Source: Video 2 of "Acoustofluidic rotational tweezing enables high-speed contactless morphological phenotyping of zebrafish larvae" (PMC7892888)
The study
The authors build a microscope-mounted chip that uses sound waves to stir the liquid in a small channel, intended to turn zebrafish larvae about their long axis without touching them, so they can be imaged from several sides and reconstructed in 3D.

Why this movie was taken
It is part of the basic description of the device. A 5 days post fertilization larva, anaesthetised with tricaine, lies in the fluid channel and is filmed in transmitted-light greyscale; there is no fluorescent marker. The genotype is not stated for this movie. Five panels are stacked vertically, each labelled with the peak-to-peak voltage (Vpp) of the AC signal applied to the sound-generating electrodes: from top to bottom 6.30, 8.80, 10.65, 12.75 and 16.10 Vpp. A clock below the panels runs from 00:00:00:00 to 00:00:07:06, apparently about 7 s (the unit of the last field is not stated). No scale bar is shown; typical larvae in the study are about 3.5 mm long.

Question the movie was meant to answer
How does the larva move at each driving voltage, and does its motion differ between voltages?

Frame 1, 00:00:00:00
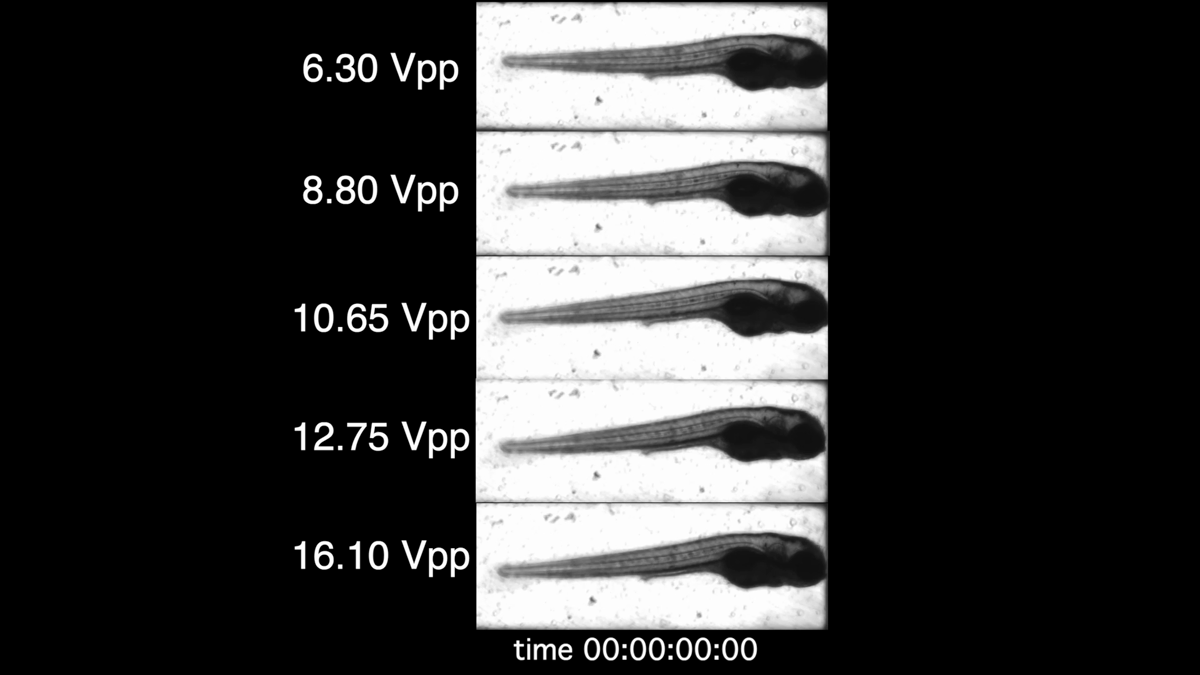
The system is a 5-day-old zebrafish larva whose own movement has been silenced so that the surrounding fluid can move it. An awake larva swims by alternating contraction of its left and right myotomes, which bend the trunk around the stiff notochord, and its vestibular reflexes help keep its back up. Tricaine blocks voltage-gated sodium channels mainly in neurons; at standard doses larval muscle still contracts when stimulated directly (PMC4121177), so swimming and righting are lost because motor commands fail (loss of righting: PMC8996001). Sound-driven streaming should then apply viscous torque to a passive, elongated body. The experiment asks how driving voltage changes its roll about the head-tail axis, and whether it also drifts or bends.

At time zero, all five panels show the larva in nearly the same side-on posture, with the trunk extended and only gently curved. The notochord runs lengthwise between dorsal and ventral muscle, with pigment cells in lines along the flank. The gut ends at the small ventral notch at the vent. The eye and the abdomen, which holds viscera, swim bladder and any remaining yolk, block or scatter most of the transmitted light, so they look dark. These asymmetric landmarks will reveal roll. Matching debris suggests the same channel, and probably the same larva, in every run. One frame cannot show whether rotation has begun.

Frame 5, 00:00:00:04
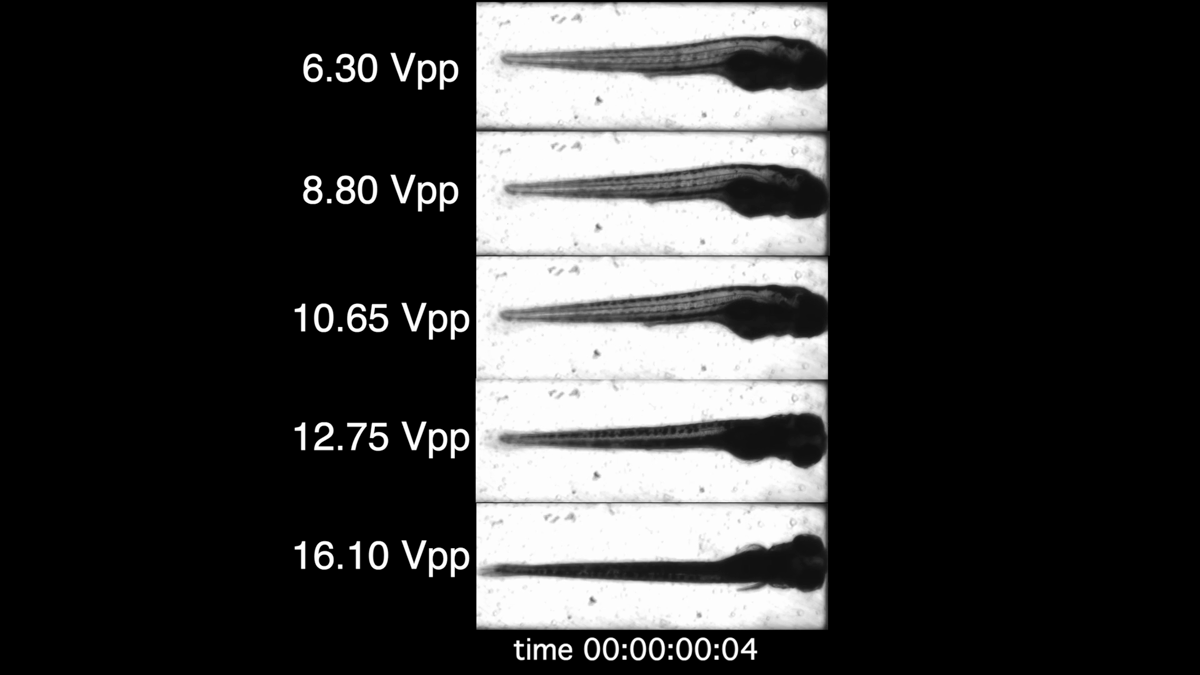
The fluid is now rolling the larva about its head-tail axis, and it turns further at each higher voltage. At 16.10 Vpp it has made roughly a quarter turn, with both eyes and both pectoral fins flanking the midline. At 12.75 Vpp it is partly turned. At 8.80 and 10.65 Vpp it has only tilted, and at 6.30 Vpp it has barely moved. All five larvae already shift between the first two frames, so they differ in speed rather than in when they start.

The vent notch rolls out of profile as dorsal melanophore rows move inward from the edge, so the back probably turns toward the viewer, although transmitted light makes near and far sides hard to separate. The trunk darkens because light now crosses its deeper dorsoventral axis and overlapping pigment stripes.

The trunk makes no swimming bend, which favours passive rotation. Streaming force generally rises with acoustic energy, roughly voltage squared, so stronger viscous torque probably explains the ordering. An apparent pause between the second and third frames is a repeated image in every run, not a halt in the roll.

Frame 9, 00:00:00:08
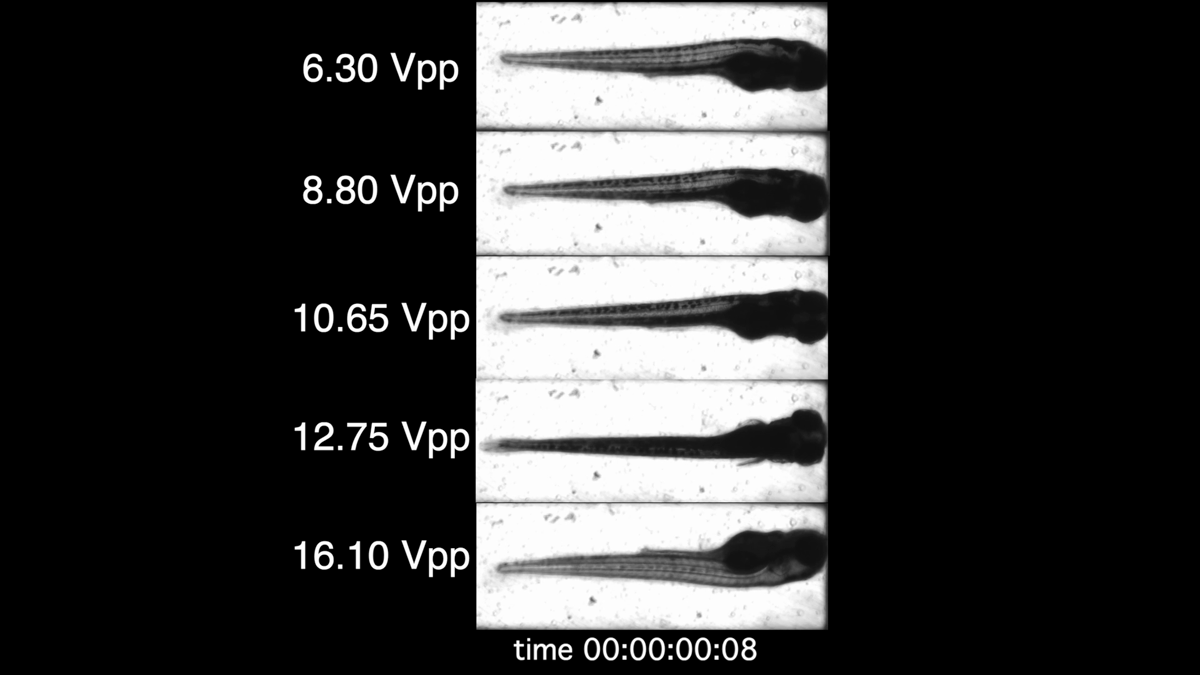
The streaming has carried the larva at 16.10 Vpp through about half a turn, so its opposite flank probably faces the viewer: the abdomen and vent now lie on the side where the back began. Its trunk brightens again as light crosses the thinner left-right axis, revealing notochord and muscle.

At 12.75 Vpp the larva passes through a nearly symmetric back or belly view, with both eyes and pectoral fins exposed, and then tilts beyond it, reaching the posture seen earlier at 16.10 Vpp. The larva at 10.65 Vpp now resembles the earlier 12.75 Vpp pose, 8.80 Vpp lags behind, and 6.30 Vpp has only begun to tilt. This shared sequence suggests one roll path travelled at different speeds. The tail tip seems to lengthen near the symmetric view, probably because the thin caudal fin becomes visible edge-on.

All panels advance together in steps of one or two clock ticks, so a brief stillness lasting one tick carries no biological meaning. The trunk shows no swimming bend.

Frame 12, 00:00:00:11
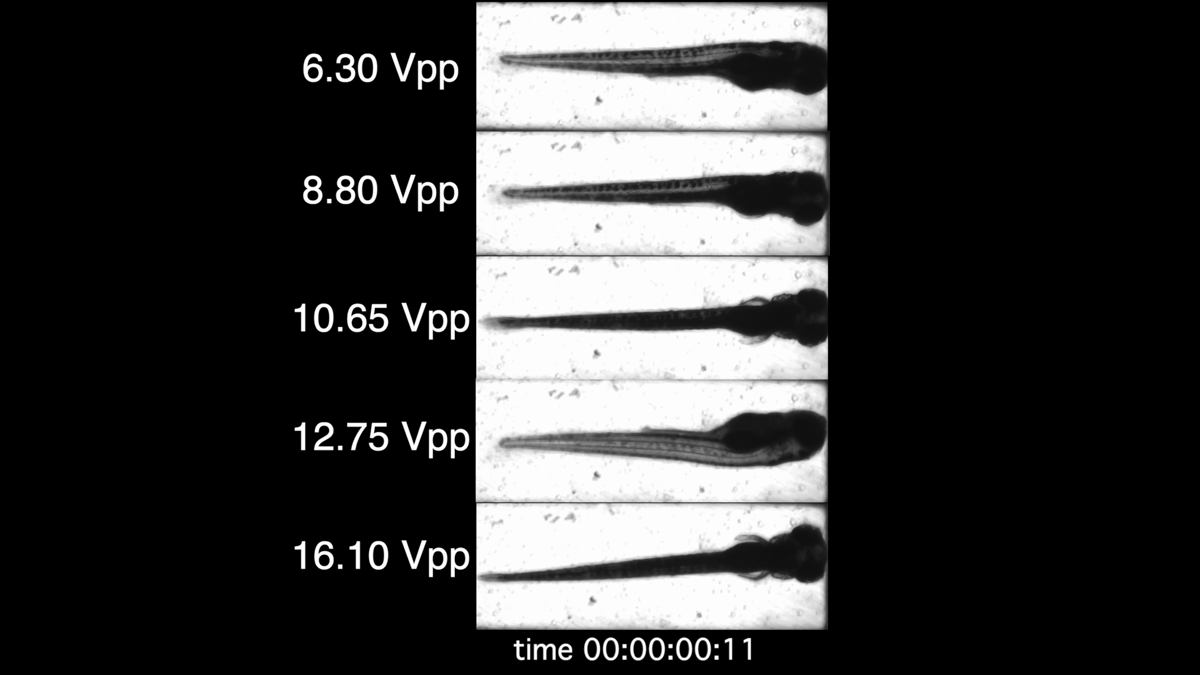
The streaming keeps rolling the larva in all five runs, and the voltage ordering holds. At 16.10 Vpp the larva leaves its half-turn posture and comes to a second nearly symmetric view, with a pectoral fin on each side. Steady torque in one direction would make this the belly, about three-quarters of a turn, but the silhouette alone cannot exclude a swing back to the back view. Its straight trunk also slants slightly, so the whole body yaws a little without a swimming bend.

At 12.75 Vpp the larva shows its opposite flank, with vent and abdomen where the back began and the notochord and muscle visible again. At 10.65 Vpp it reaches the quarter-turn view; 8.80 and 6.30 Vpp are still tilting.

At 12.75 Vpp the first quarter-turn took about six ticks and the second about five, so the roll is nearly even at this drive, within the one- to two-tick image steps. Nothing here suggests that the flow was still building up at the start.

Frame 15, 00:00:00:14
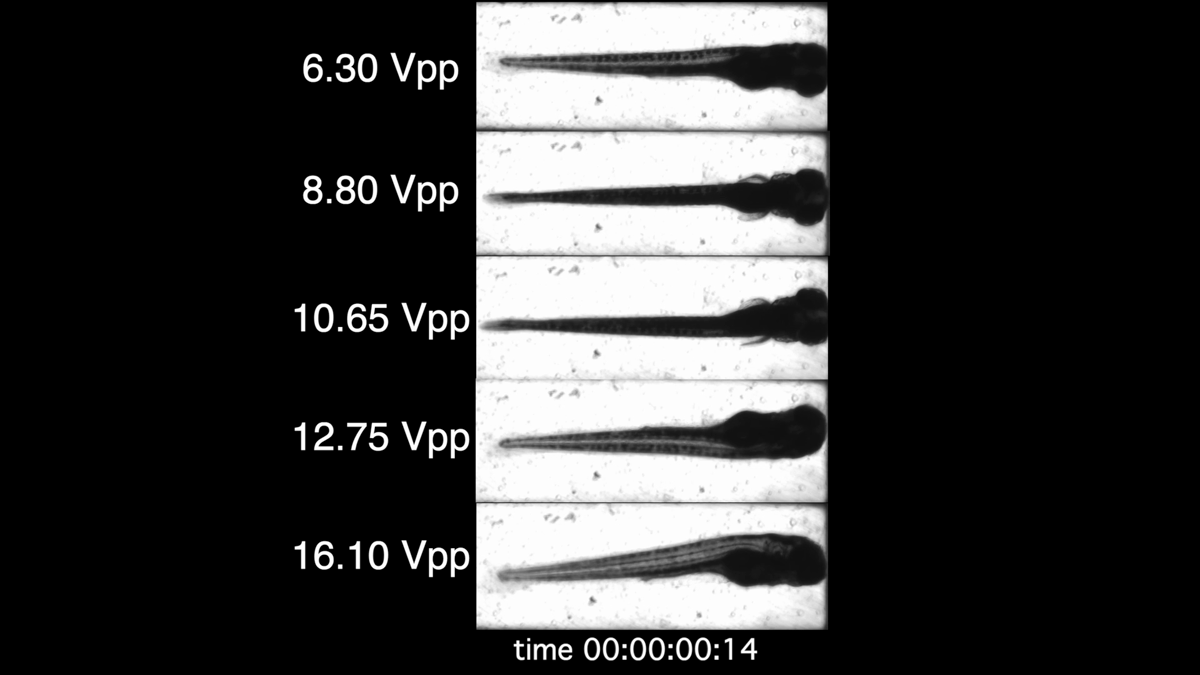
The streaming has brought the larva at 16.10 Vpp back to its starting flank: the abdomen and vent return to their original side, and the trunk brightens enough to show notochord and muscle. On the way, a pectoral fin projects mainly past the dorsal-side edge, whereas the 8.80 Vpp larva tilting toward its first symmetric view shows one mainly below. A simple swing back should retrace that pose, so this favours a completed full turn through the belly view, though silhouettes don't prove it. The body still slants as it arrives, so some yaw accompanies the roll here.

At 12.75 Vpp the larva rolls on past its opposite side view; the vent notch flattens and the trunk darkens. At 8.80 Vpp it reaches the quarter-turn view, while at 10.65 Vpp it has turned a little beyond it. That view comes about 12-13 ticks into the 10.65 Vpp run and 15-17 ticks into the 8.80 Vpp run, a ratio near the 1.46 expected if torque follows voltage squared, so neither larva needs to have slowed there. At 6.30 Vpp the tilt deepens slowly.

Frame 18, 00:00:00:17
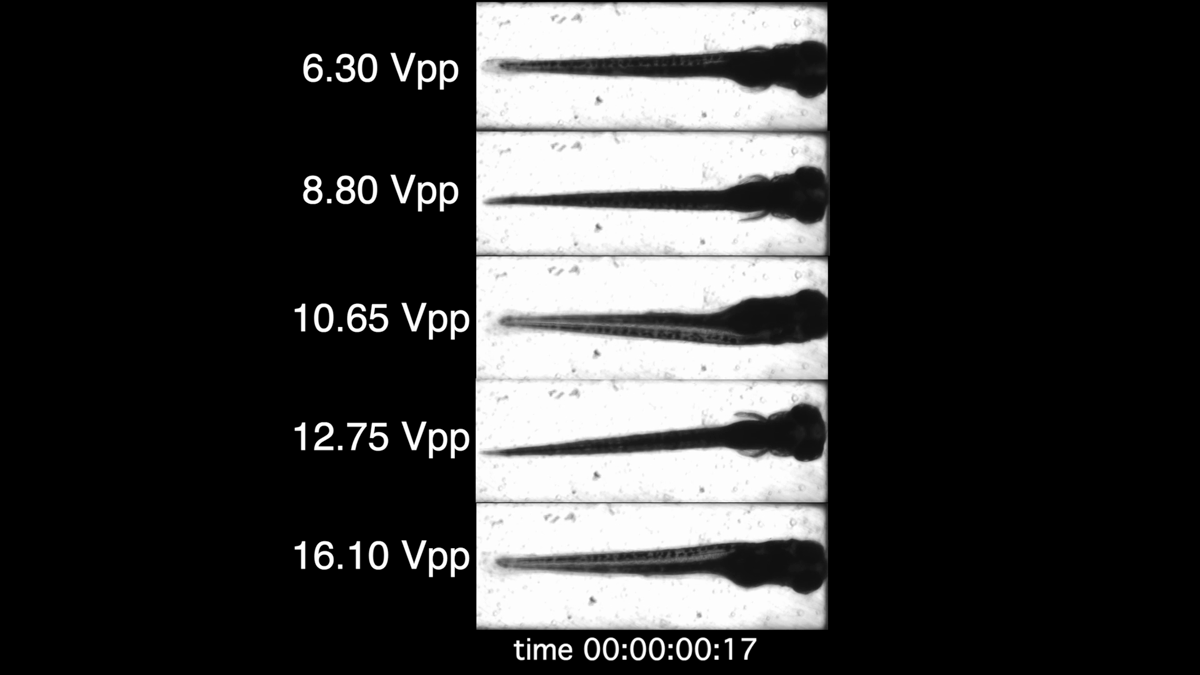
The streaming carries the larva at 16.10 Vpp through its starting side view and into a second turn. Its abdomen and vent come fully into profile, then the trunk darkens and the dorsal melanophore rows move inward. It now nearly repeats the early tilt that the 6.30 Vpp larva showed one note ago. Leaving the side view in a different pose from the one it arrived in supports continuous one-way roll over a swing back.

At 12.75 Vpp the larva reaches the probable belly view, with a pectoral fin projecting past the same edge and the trunk slanting as at 16.10 Vpp earlier. The 16.10 Vpp slant has since largely relaxed, so the yaw is probably a reversible wobble tied to roll angle, as expected if the body's long axis is slightly inclined to the axis it rolls about.

At 10.65 Vpp the larva rolls from its back view and nears the opposite flank. At 8.80 Vpp it is at and just past its quarter turn, and 6.30 Vpp approaches that view.

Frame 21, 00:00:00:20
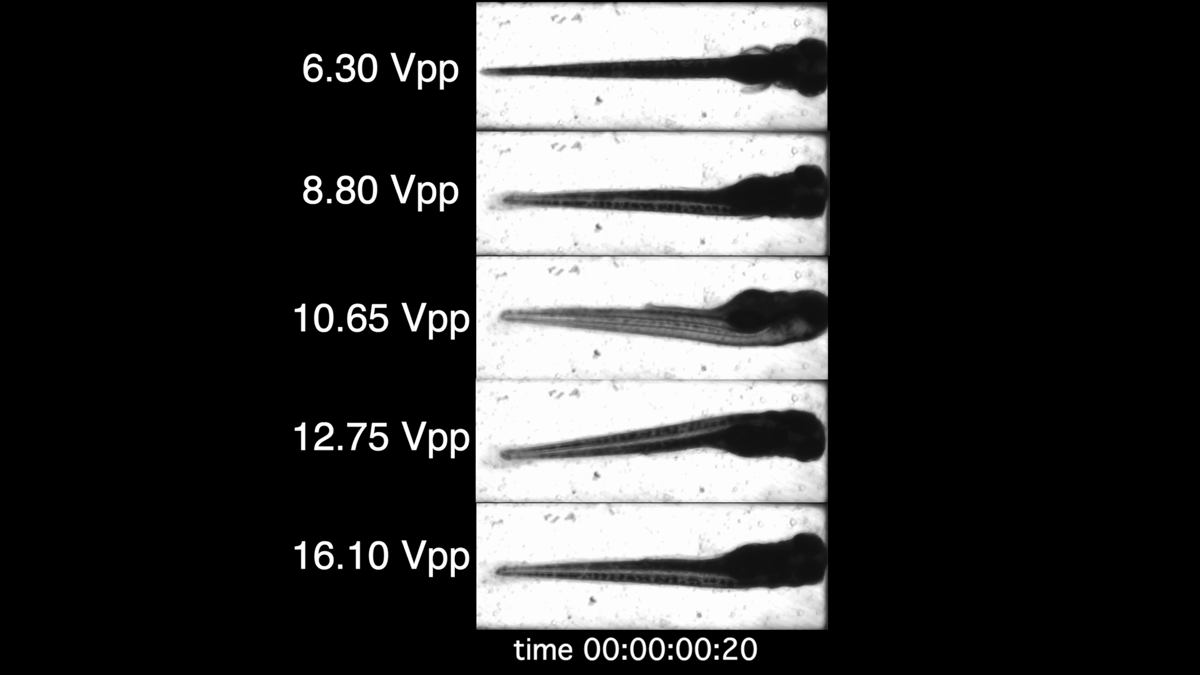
The streaming is now driving the 16.10 Vpp larva through its second turn along the same path as the first. It passes the probable back view with a pectoral fin projecting past the same edge, then tilts toward its opposite flank. Successive back views are about 14 ticks apart, which favours sustained one-way rotation.

The 8.80 Vpp larva has moved beyond its back view and reached almost the same tilt, but one whole turn behind. It spent several ticks around the back view that 16.10 Vpp crossed within a step or two. That is what its roughly fourfold slower roll predicts, so it does not by itself show that weak torque struggles at this orientation.

At 10.65 Vpp the larva reaches its opposite flank, with the vent notch, abdomen and notochord clear; at 6.30 Vpp it nears the end of its first quarter turn, the caudal fin not yet fully edge-on. At 12.75 Vpp it rolls from the probable belly view toward its starting flank. Its slant steepens without a swimming bend, fitting a wobble that peaks beyond that view.

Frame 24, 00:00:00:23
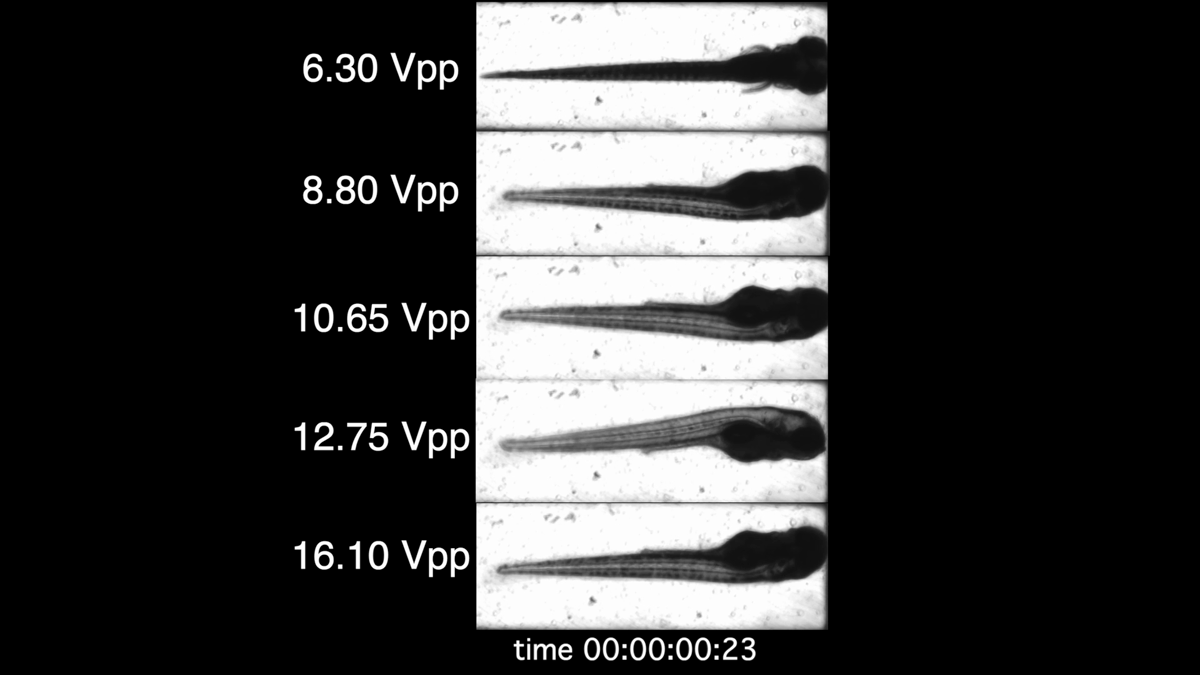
The streaming completes the first full turn at 12.75 Vpp: the abdomen, vent notch and notochord return to profile on the larva's starting side. That turn took about 23 ticks, against roughly 14-15 at 16.10 Vpp. This difference is close to the 1.6-fold expected if torque follows voltage squared, though two runs cannot establish the law. The slant eases as the starting flank returns, supporting a wobble tied to roll angle.

At 16.10 Vpp the larva crosses its opposite flank quickly and tilts beyond it, again about 14 ticks after the previous crossing. At 10.65 Vpp it leaves the same view more slowly and now shares nearly the same pose, probably one turn behind. At 8.80 Vpp it approaches that flank, with trunk muscle and notochord emerging. Approach and departure look alike in transmitted light, so direction rests on each larva's sequence.

At 6.30 Vpp the larva turns through its probable back view, with both pectoral fins exposed and the caudal fin now edge-on. Its first quarter turn has taken about 23 ticks, as long as a whole turn at 12.75 Vpp.

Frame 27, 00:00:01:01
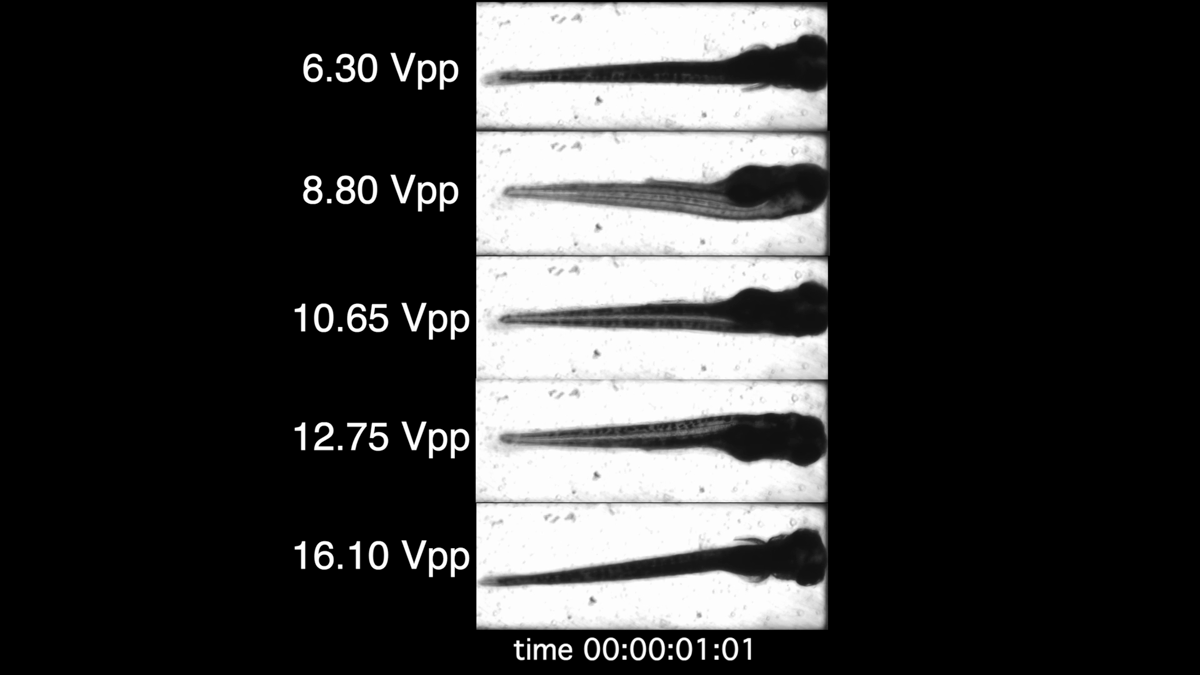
The streaming brings the 16.10 Vpp larva to its second probable belly view, about 15 ticks after the first. The pectoral fin again projects past the same edge, and the straight trunk slants as before, so the yaw recurs at this roll angle and is probably set by body shape. The clock rolls from 24 to the next second, so a tick is 1/25 s. If playback is real time, turns take about 0.6 s here and 0.9 s at 12.75 Vpp.

At 12.75 Vpp the larva begins its second turn: dorsal melanophore rows move inward and the trunk darkens. At 10.65 Vpp it rolls on toward the belly view, while at 8.80 Vpp it reaches its opposite flank, with vent notch and notochord clear. At 6.30 Vpp it leaves the probable back view, its caudal fin widening as it tilts, so even the weakest torque carries it through without stalling.

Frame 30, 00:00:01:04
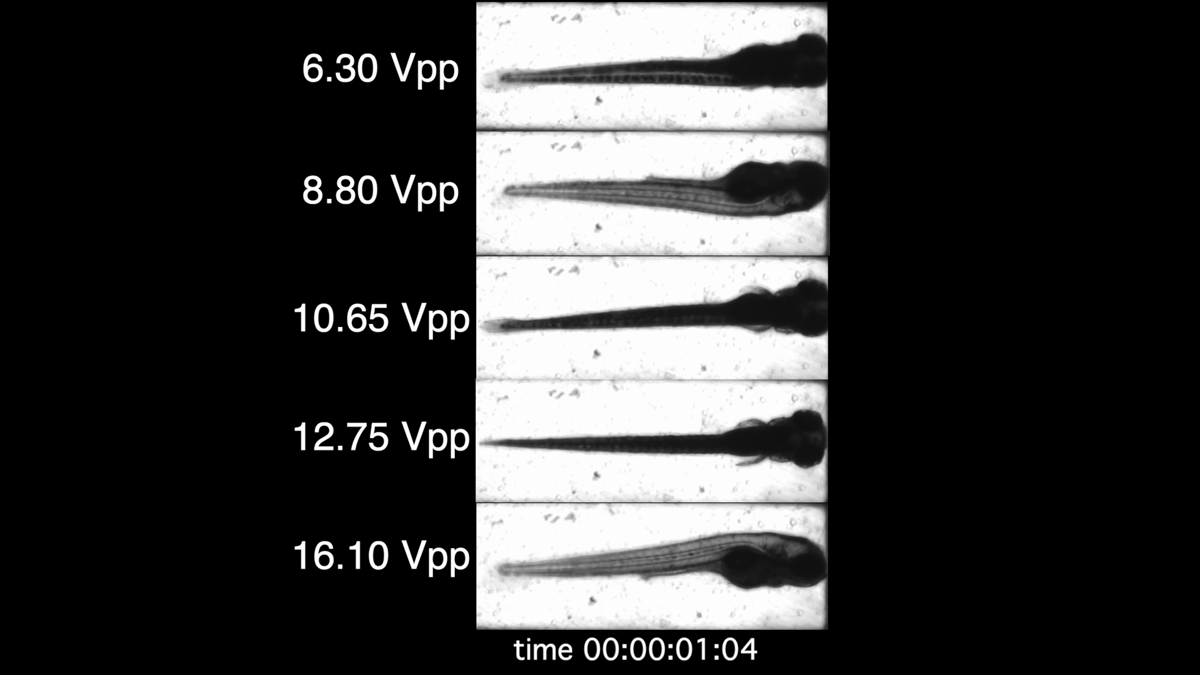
The streaming completes a second full turn at 16.10 Vpp: the larva rolls from its probable belly view to its starting flank, where the abdomen and vent notch return to profile and light again crosses notochord and muscle. The body still slants, as on its previous arrival, so the yaw repeats with roll angle.

At 12.75 Vpp the larva rolls into its second probable back view, both pectoral fins exposed. This quarter turn took about six ticks, the same as its first. The roll was therefore already at full speed when the clip opened, either because the flow builds up faster than these frames can resolve or because the clip was cut in after rotation had begun.

At 10.65 Vpp the larva nears the belly view and its trunk begins to slant. The 8.80 Vpp larva crosses its opposite-flank view, looking much alike on either side of it. At 6.30 Vpp the larva continues beyond the back view, its fin leaving profile as notochord and muscle emerge.

